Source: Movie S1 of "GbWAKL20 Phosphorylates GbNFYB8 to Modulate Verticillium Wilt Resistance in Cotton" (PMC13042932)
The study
The authors study GbWAKL20, a wall-associated receptor-like kinase of the cotton Gossypium barbadense, and its part in the response to the fungus Verticillium dahliae.

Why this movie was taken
It belongs to a set of four time-lapse movies (S1–S4) on where GbWAKL20 is in living cells. 35S::GbWAKL20-GFP was transiently expressed in Nicotiana benthamiana leaf epidermis by Agrobacterium infiltration; localisation imaging was done about three days later on a Zeiss LSM 780 confocal. No fungal treatment is mentioned for these movies. Four panels: top left red, probably a co-expressed red compartment marker (the paper used plasma membrane, Golgi, ER and nuclear markers; which one is here is not stated); top right green, GbWAKL20-GFP, with yellow arrows at the same positions in the first and last frames; bottom left transmitted light; bottom right merge. Frame interval and duration are not stated; the scale bar label is hard to read. The focal plane may shift during the movie.

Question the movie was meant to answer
Where is the GbWAKL20-GFP signal in the cell, and does its distribution change over time?

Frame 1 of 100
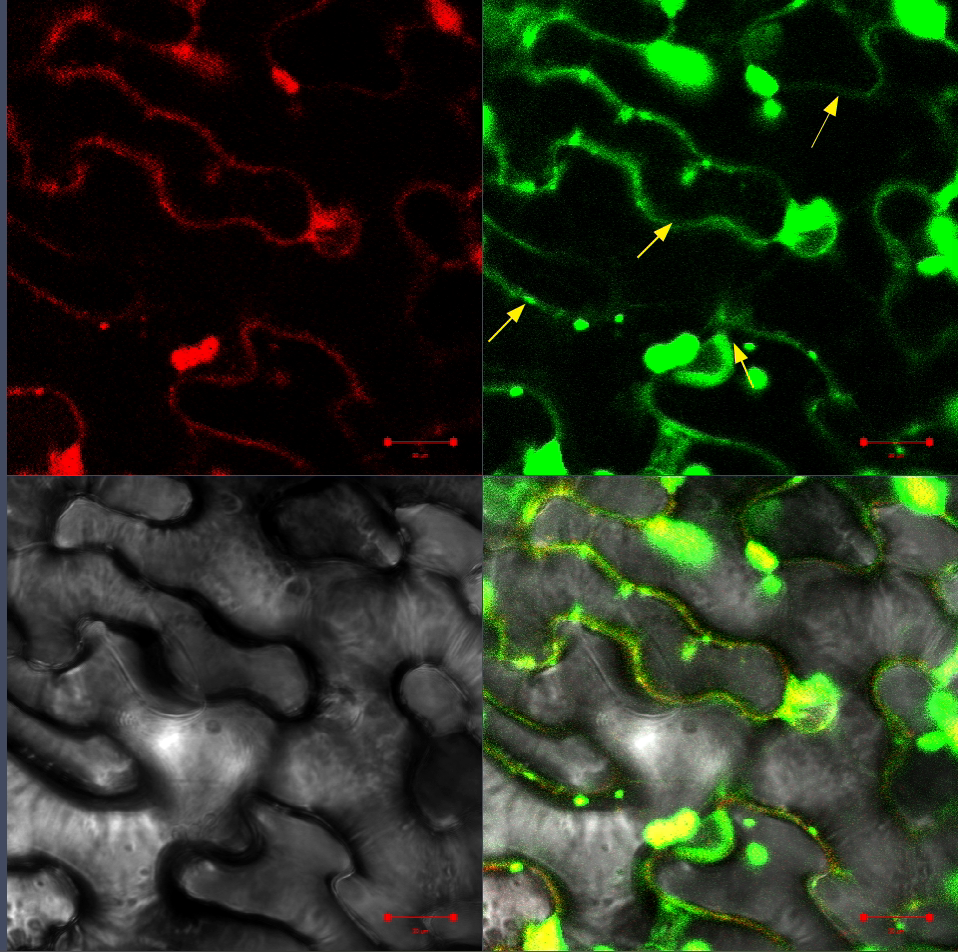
These are lobed pavement cells of a *Nicotiana benthamiana* leaf, interlocked like jigsaw pieces. In such cells a large central vacuole usually presses the cytoplasm into a thin layer against the wall, so plasma membrane, cortical ER and cytosol can all appear as one line at the cell edge. Wall-associated kinases typically enter the ER, pass through the Golgi and settle in the plasma membrane; a cotton relative, GhWAK77-GFP, was seen only there in tobacco epidermis (PMC8122570). The movie asks whether GbWAKL20-GFP keeps one distribution or shifts over time, without any stated fungal challenge.

At the start, GbWAKL20-GFP traces the lobed cell margins, where the probable compartment marker largely overlaps it. That fits a plasma membrane pool but does not exclude cortical cytoplasm or ER. The protein also occupies small spots along the margins, possibly Golgi or endosomes, and large bodies too saturated to show internal structure. Some bodies also carry the marker, although bleed-through could contribute. In the middle cell, between the central lobe and the lower lobed cell, a crescent lying against the lower cell's wall is much richer in GFP. One body, just beyond the central lobe tip, caps a dimmer rounded disc. These bodies may be cytoplasm gathered around nuclei, or protein accumulating under the strong 35S promoter. The arrows mark margin sites, some only faintly labelled, giving a baseline for later change.

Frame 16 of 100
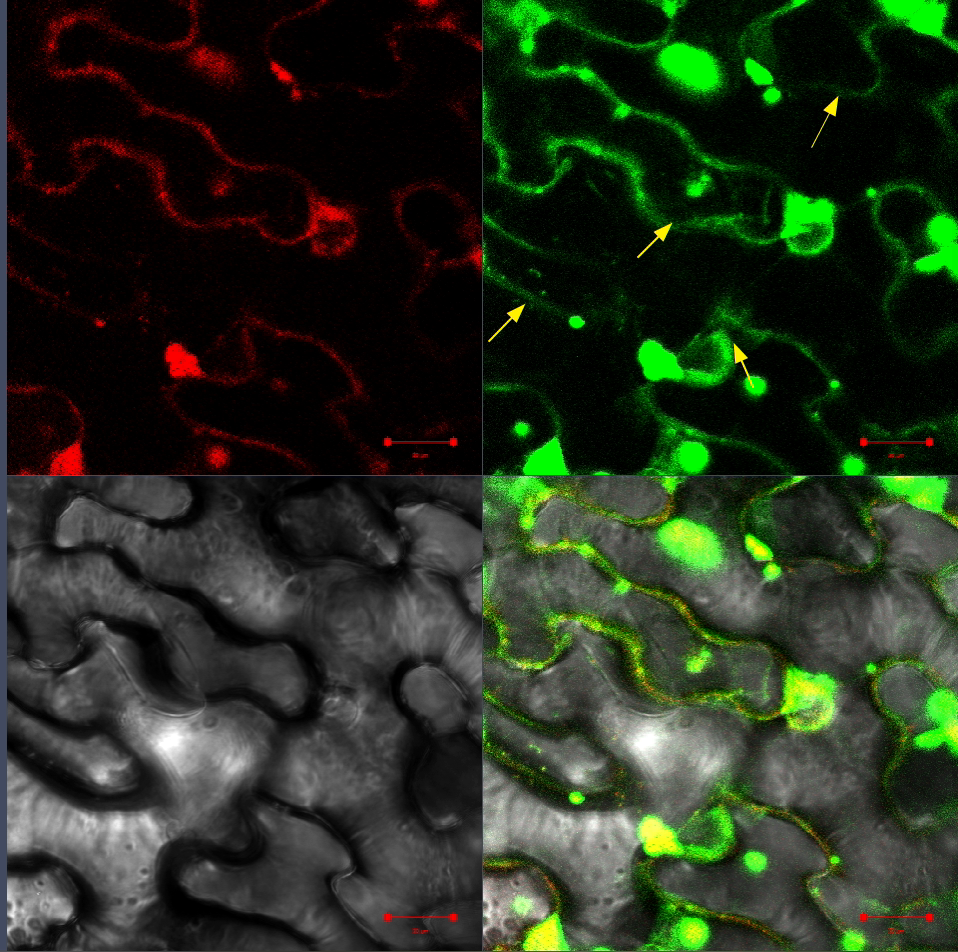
GbWAKL20-GFP keeps its peripheral pool while the bodies and spots inside the cells rearrange, most simply through cytoplasmic streaming, which in plant cells is driven by myosin XI motors on actin (PMC13680970). Most lobed margins stay labelled and the transmitted-light outlines hold still, so the cells themselves have not moved sideways.

Against that steady edge, the two-lobed body in the middle cell bunches from about 17 to 12 µm long by frame 9, taking the scale bar as 20 µm, and carries the marker with it, while the GFP-rich crescent beside it persists. Some marginal spots leave the plane, including the one at the left arrow, where the marker dims too, and others appear. A round body comes into view outside the lower margin of the lower cell by frame 3. Mobile, deformable bodies fit cytoplasm or membrane compartments better than fixed wall deposits, although a slight focus shift could also make some appear or vanish.

Fine GFP strands now show inside the central lobe, probably cytoplasmic or ER strands. They suggest that not all the protein is at the plasma membrane. Nothing yet shows net transfer between pools.

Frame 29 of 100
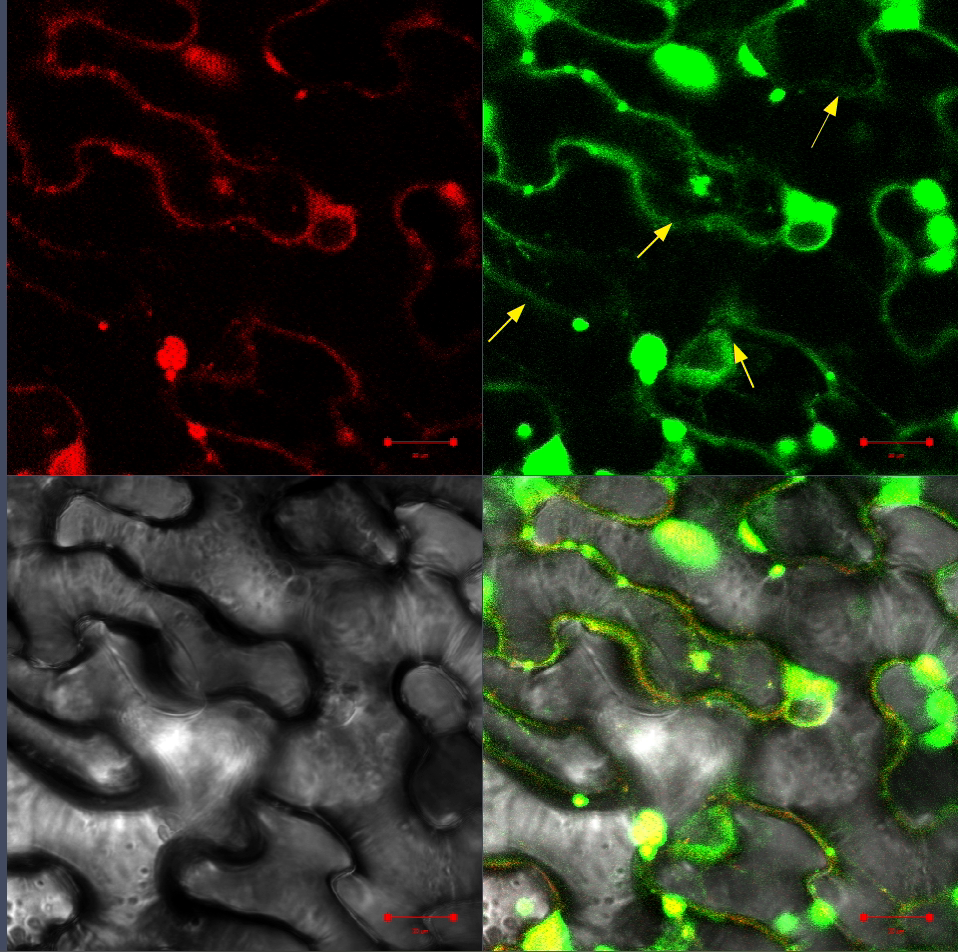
GbWAKL20-GFP bodies now travel over longer distances while most of the margin signal holds its course, which strengthens the case for active transport, probably streaming. In the lower cell, the round body beside the arrow stays nearby until about frame 23, then crosses roughly 13 µm toward the lower margin by frame 24 and slows near another body. A second, marker-bearing body moves up to that margin from outside the lower cell. In the middle cell, the compact lump separates from the GFP-rich crescent between frames 27 and 29. Opposing movements within still cells are hard to explain by focus shift alone.

In the right-hand cell, a marker-rich body joins two GFP bodies that show little marker. Structures such as the crescent show that GFP adds only weakly to the marker channel, so the bodies probably differ in content, although saturation hides their true GFP level.

Just beyond the central lobe tip, probably in the neighbouring cell, GFP and marker clearly rim a rounded body about 14 µm across with a dimmer centre. This fits ER around a nucleus, though membrane around a vacuolar pocket would look similar. Nothing shows a body delivering protein to the plasma membrane.

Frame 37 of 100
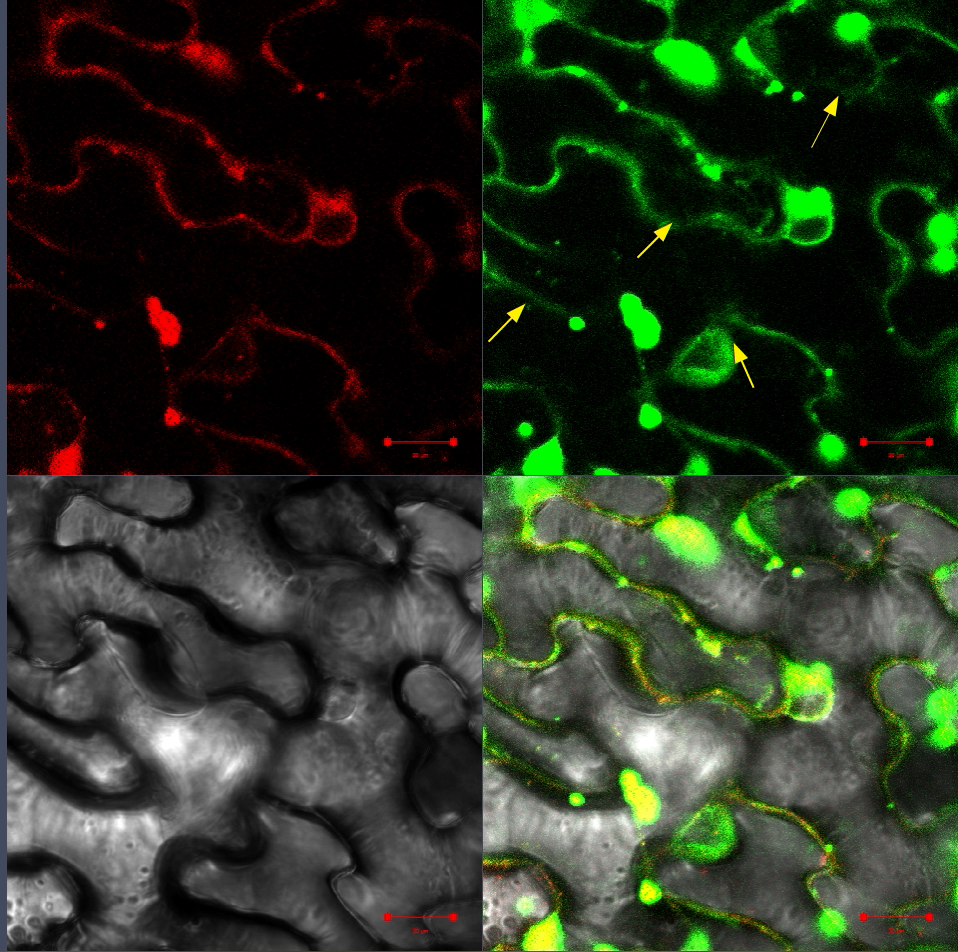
GbWAKL20-GFP bodies keep moving and reshaping while the peripheral pool stays put, as expected if streaming carries soft cytoplasmic or endomembrane material past a stable cortex. In the middle cell, the compact lump travels about 10 µm away from the crescent. It is rounded at frames 31 to 33, then stretches to about 16 µm by frame 37, with the marker following throughout; the GFP-rich crescent changes less. A dotted thread now links the lump to the round body at the lower cell's margin, probably a cytoplasmic strand and a likely track for streaming.

In the central lobe, a body carrying both signals reaches the upper margin by frame 31 and slides along it, yet stays discrete. That shows contact or close approach, not fusion with the plasma membrane. Fine strands again cross this lobe, probably cytoplasm or ER.

In the right-hand cell, the marker-rich body has left, while two marker-poor bodies remain, supporting separate contents.

Transmitted light now outlines a rounded body where GFP and marker form the ring. A sphere of this size with a membrane rim favours a nucleus wrapped in ER, although a vacuolar pocket is still possible.

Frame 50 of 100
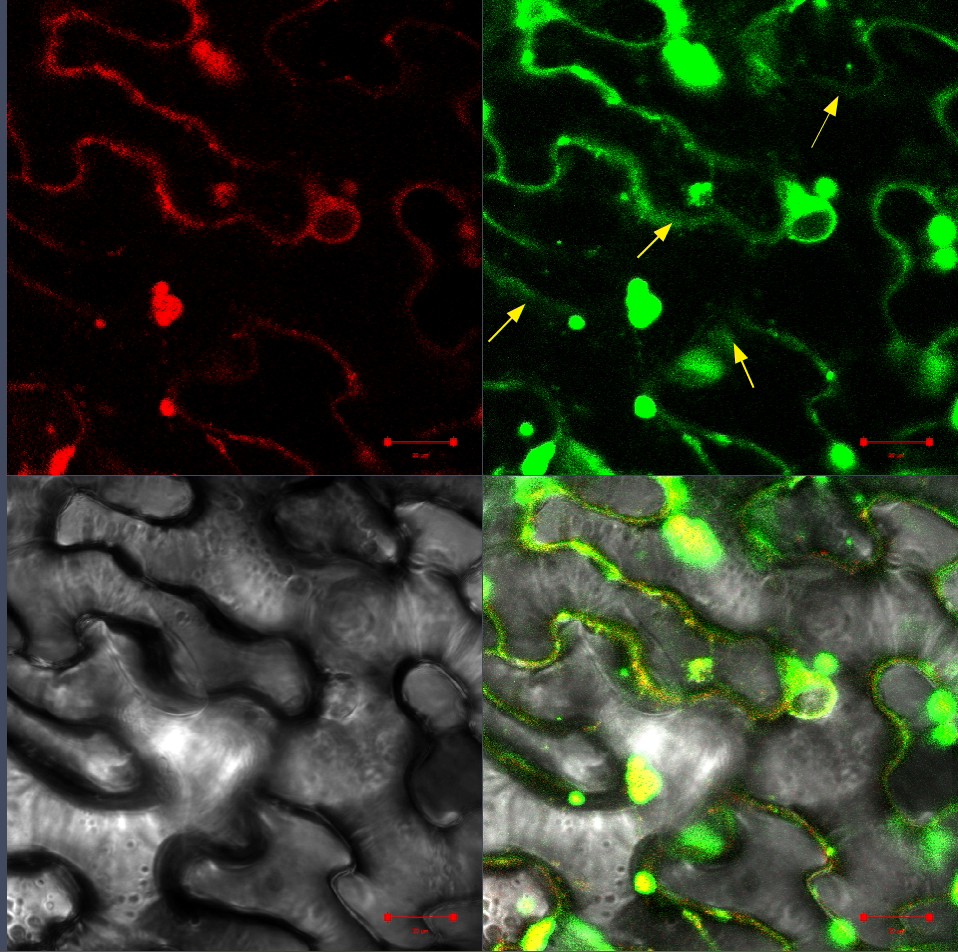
GbWAKL20-GFP stays at the cell margins while the mobile pool keeps circulating, and one body now shows that reaching the edge does not mean delivery. In the central lobe, the body I followed along the upper margin loosens into an irregular clump by frame 41, pulls into the lobe, lies near the opposite margin by frame 46, then sits in the interior as a granular cluster by frame 50. The marker travels with it. This fits a cluster of small compartments or ER-rich cytoplasm carried by streaming, rather than fusion with the plasma membrane.

In the middle cell, the stretched lump reaches about 20 µm at frame 40, then contracts to 15 µm by frame 46 and 13 µm by frame 50 without losing area. Its shape change is therefore reversible, as if several units were sliding past one another. Beyond the central lobe tip, a round body appears beside the ring's thick cap by frame 46; it may have separated from the cap or entered the plane.

The GFP-rich crescent loses its dark centre and shrinks to a hazy patch. Similar blurring in the upper right cell suggests movement in depth or focus drift, not protein loss.

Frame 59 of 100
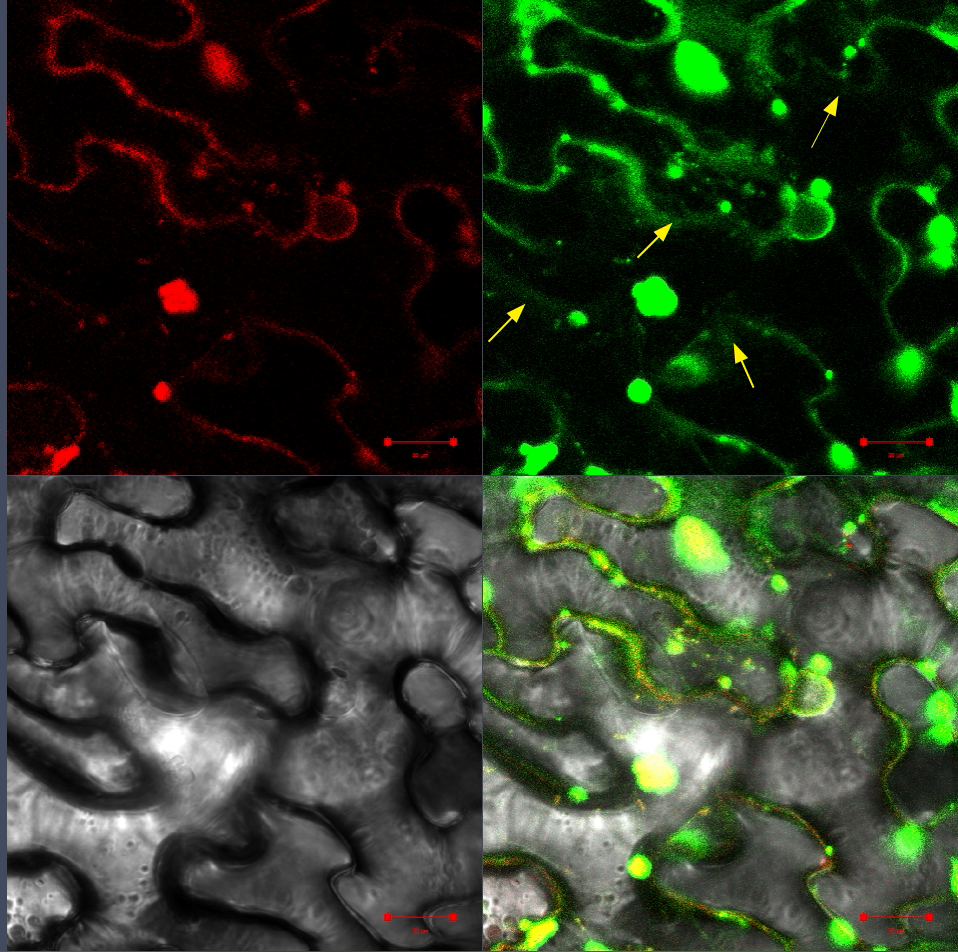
The cytoplasm carrying GbWAKL20-GFP loosens up in the central lobe. The granular cluster stretches by frame 53 and resolves into two round bodies with smaller spots by frame 55. By frame 59, one body lies near the upper margin, another nearer the lower one, and fine spots lie scattered between them. The marker also becomes scattered spots here. This favours a cluster of separable compartments, perhaps Golgi or endosomes, over one solid aggregate, although some spots may have entered from another depth.

In the middle cell, the lump broadens into a rounded, lobed mass about 12 µm across, and transmitted light begins to show rounded profiles within it, as a cluster of organelles would. The faint thread still reaches toward the round body at the end of the lower cell.

The thick cap on the ring shrinks mainly after frame 55, leaving the rim and neighbouring round body; it may have flowed away or left the plane. The crescent stays a hazy patch. Most of the margin pool persists with no visible delivery to it, but at the left arrow both GFP and marker have faded, which fits the edge leaving the focal plane.

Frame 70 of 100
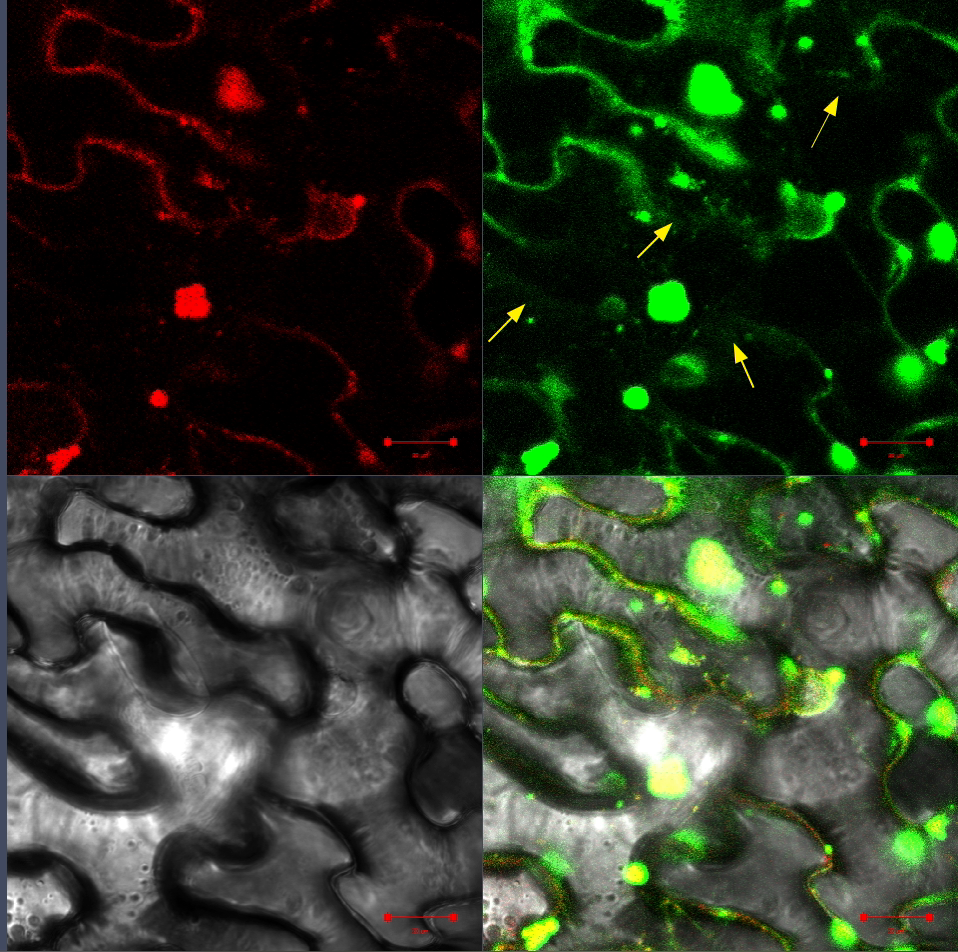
GbWAKL20-GFP stays on most lobed margins while the mobile pool keeps splitting and regrouping, consistent with streaming. In the right-hand cell, the lower of two stacked GFP bodies stretches to the opposite margin by frame 66, and a separate body with relatively little marker sits there by frame 68. It remains distinct, so this looks like cytoplasm or endomembrane reaching the cortex rather than fusing with the plasma membrane. Further down, a marker-bearing body meets a marker-poor one by frame 63 and slides past it by frame 70, so touching does not mix their contents visibly.

The large body in the cell above the central lobe has begun to travel, covering about 8 µm along that cell, and transmitted light shows rounded profiles inside it.

In the central lobe, the scattered spots gather, spread and partly regroup. Its upper border gains a GFP-rich wedge by frame 61 that lasts to frame 70 with comparatively little marker, probably local cytoplasm thickening, though tilt of the cell edge could contribute.

A straight thread beyond the ring becomes clearer, and branching threads appear near the lower cell's margin, likely cytoplasmic strands. Near the central arrow, GFP and marker both become patchy, so a depth change is as plausible as loss of membrane protein.

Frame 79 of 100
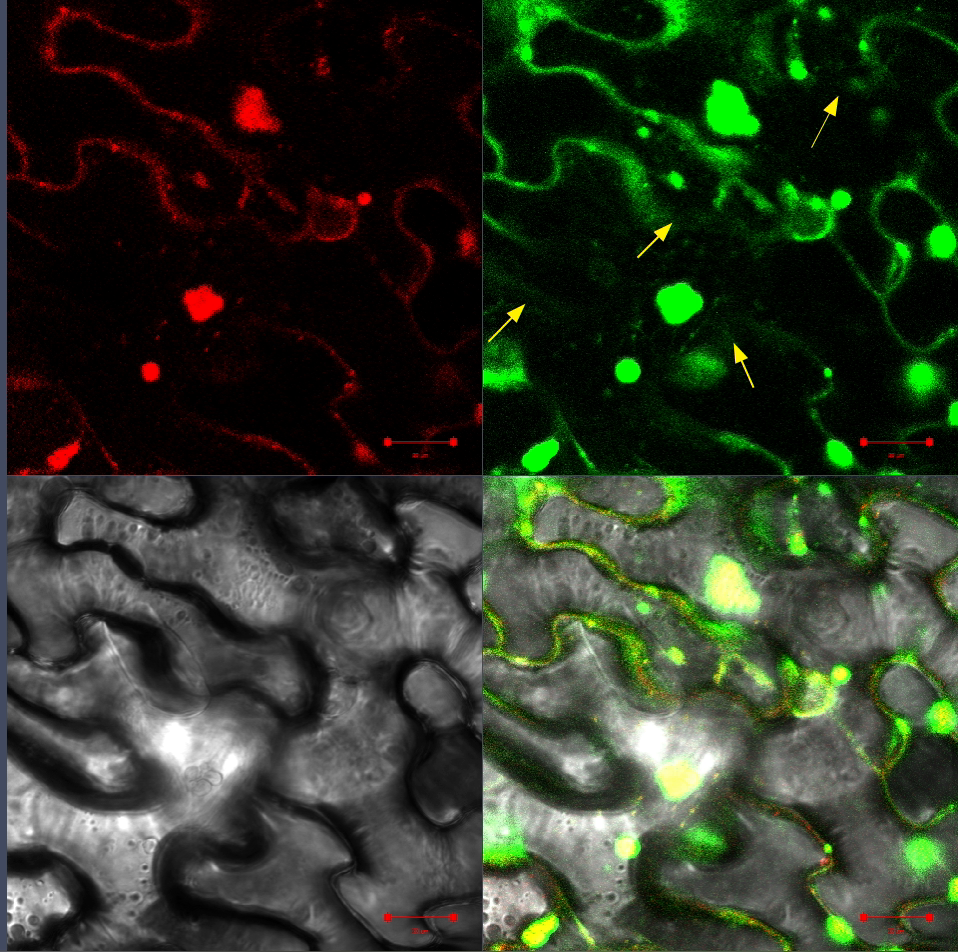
The GbWAKL20-GFP cytoplasm reorganises from scattered compartments into strands, while most margins stay labelled. In the central lobe, the small spots are still separate at frame 76, when a thread links the upper GFP-rich wedge to the ring beyond the tip. By frame 79, short branched segments lie there, carrying GFP and marker in about the same proportion as the cell margin. These are probably ER or cytoplasmic strands, since plasma membrane would not branch through the interior, so the marker too is probably not confined to the plasma membrane. The wedge thins meanwhile, though a depth change could contribute. The straight thread from the ring brightens and now shows faint marker.

In the middle cell, transmitted light resolves the lump into a cluster of rounded profiles, each roughly 5 µm across. The large body above the central lobe, which has moved another 8 µm or so, looks similar, and in both the marker signal covers the profiles. Plastids fit well, because pavement cells contain small chlorophyll-bearing chloroplasts (PMC8999904), and chlorophyll could then add to the marker channel. The round body leaves the end of the lower cell after frame 75 and moves into the middle cell, so contact again has not led to visible delivery.

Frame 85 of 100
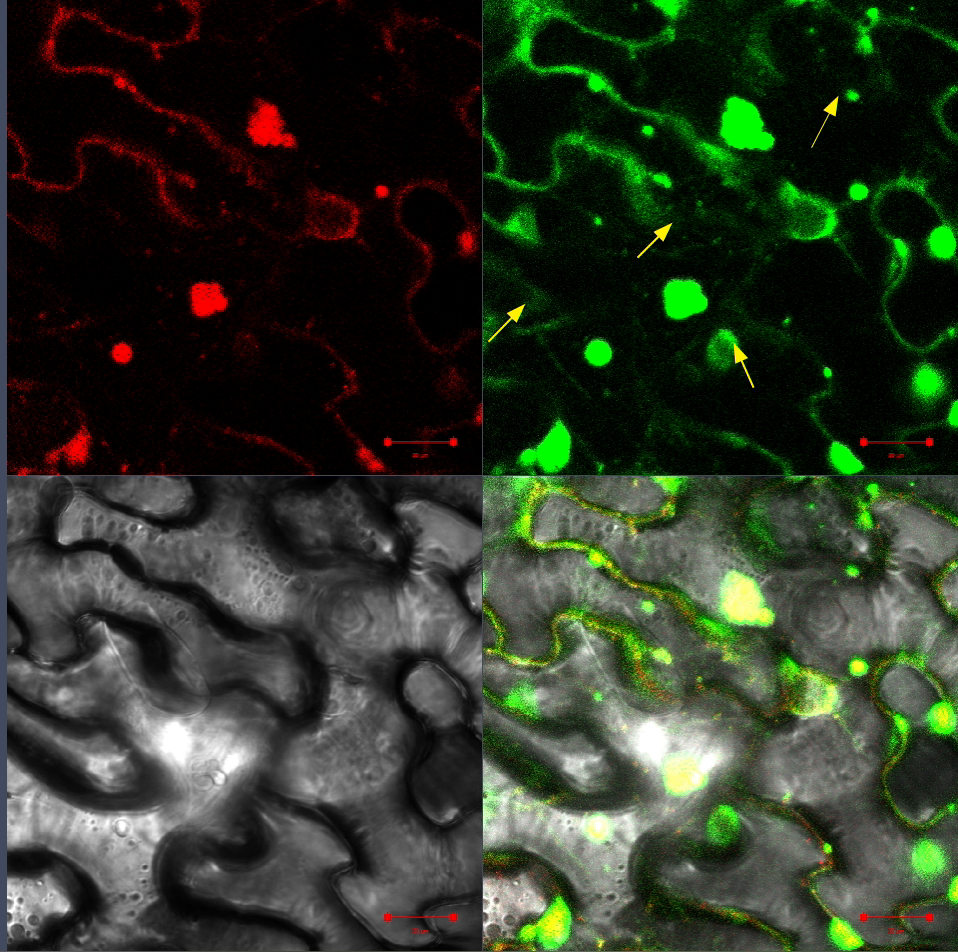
GbWAKL20-GFP strands in the central lobe prove short-lived, as expected of a streaming, continually remodelled ER or cytoplasmic network. The branched segments shrink to one short piece by frame 81 and scattered spots by frames 83 to 85; breaking up or leaving the plane would look alike. The straight thread from the ring also fades, while the ring's round body pulls clearly away.

In the middle cell, the round body moves about 10 µm further from the lower cell, and transmitted light shows a matching rounded profile. This suggests a discrete organelle or vesicle rather than loose cytoplasm. A plastid would fit, but chlorophyll would explain the marker signal more easily than the strong GFP signal. The large clustered body above the central lobe also advances by about 6 µm. The crescent sharpens around a darker centre, probably cytoplasm around a nucleus or vacuolar pocket.

Near the upper arrow, a small body reaches the tip by frame 83 and lies just past it at frame 85. Such a site can therefore gain signal through passing traffic. The upper-left and right-hand margins stay labelled, whereas at the central and left arrows GFP and marker are both weaker than at the start, as a tilted or drifting focal plane would produce.

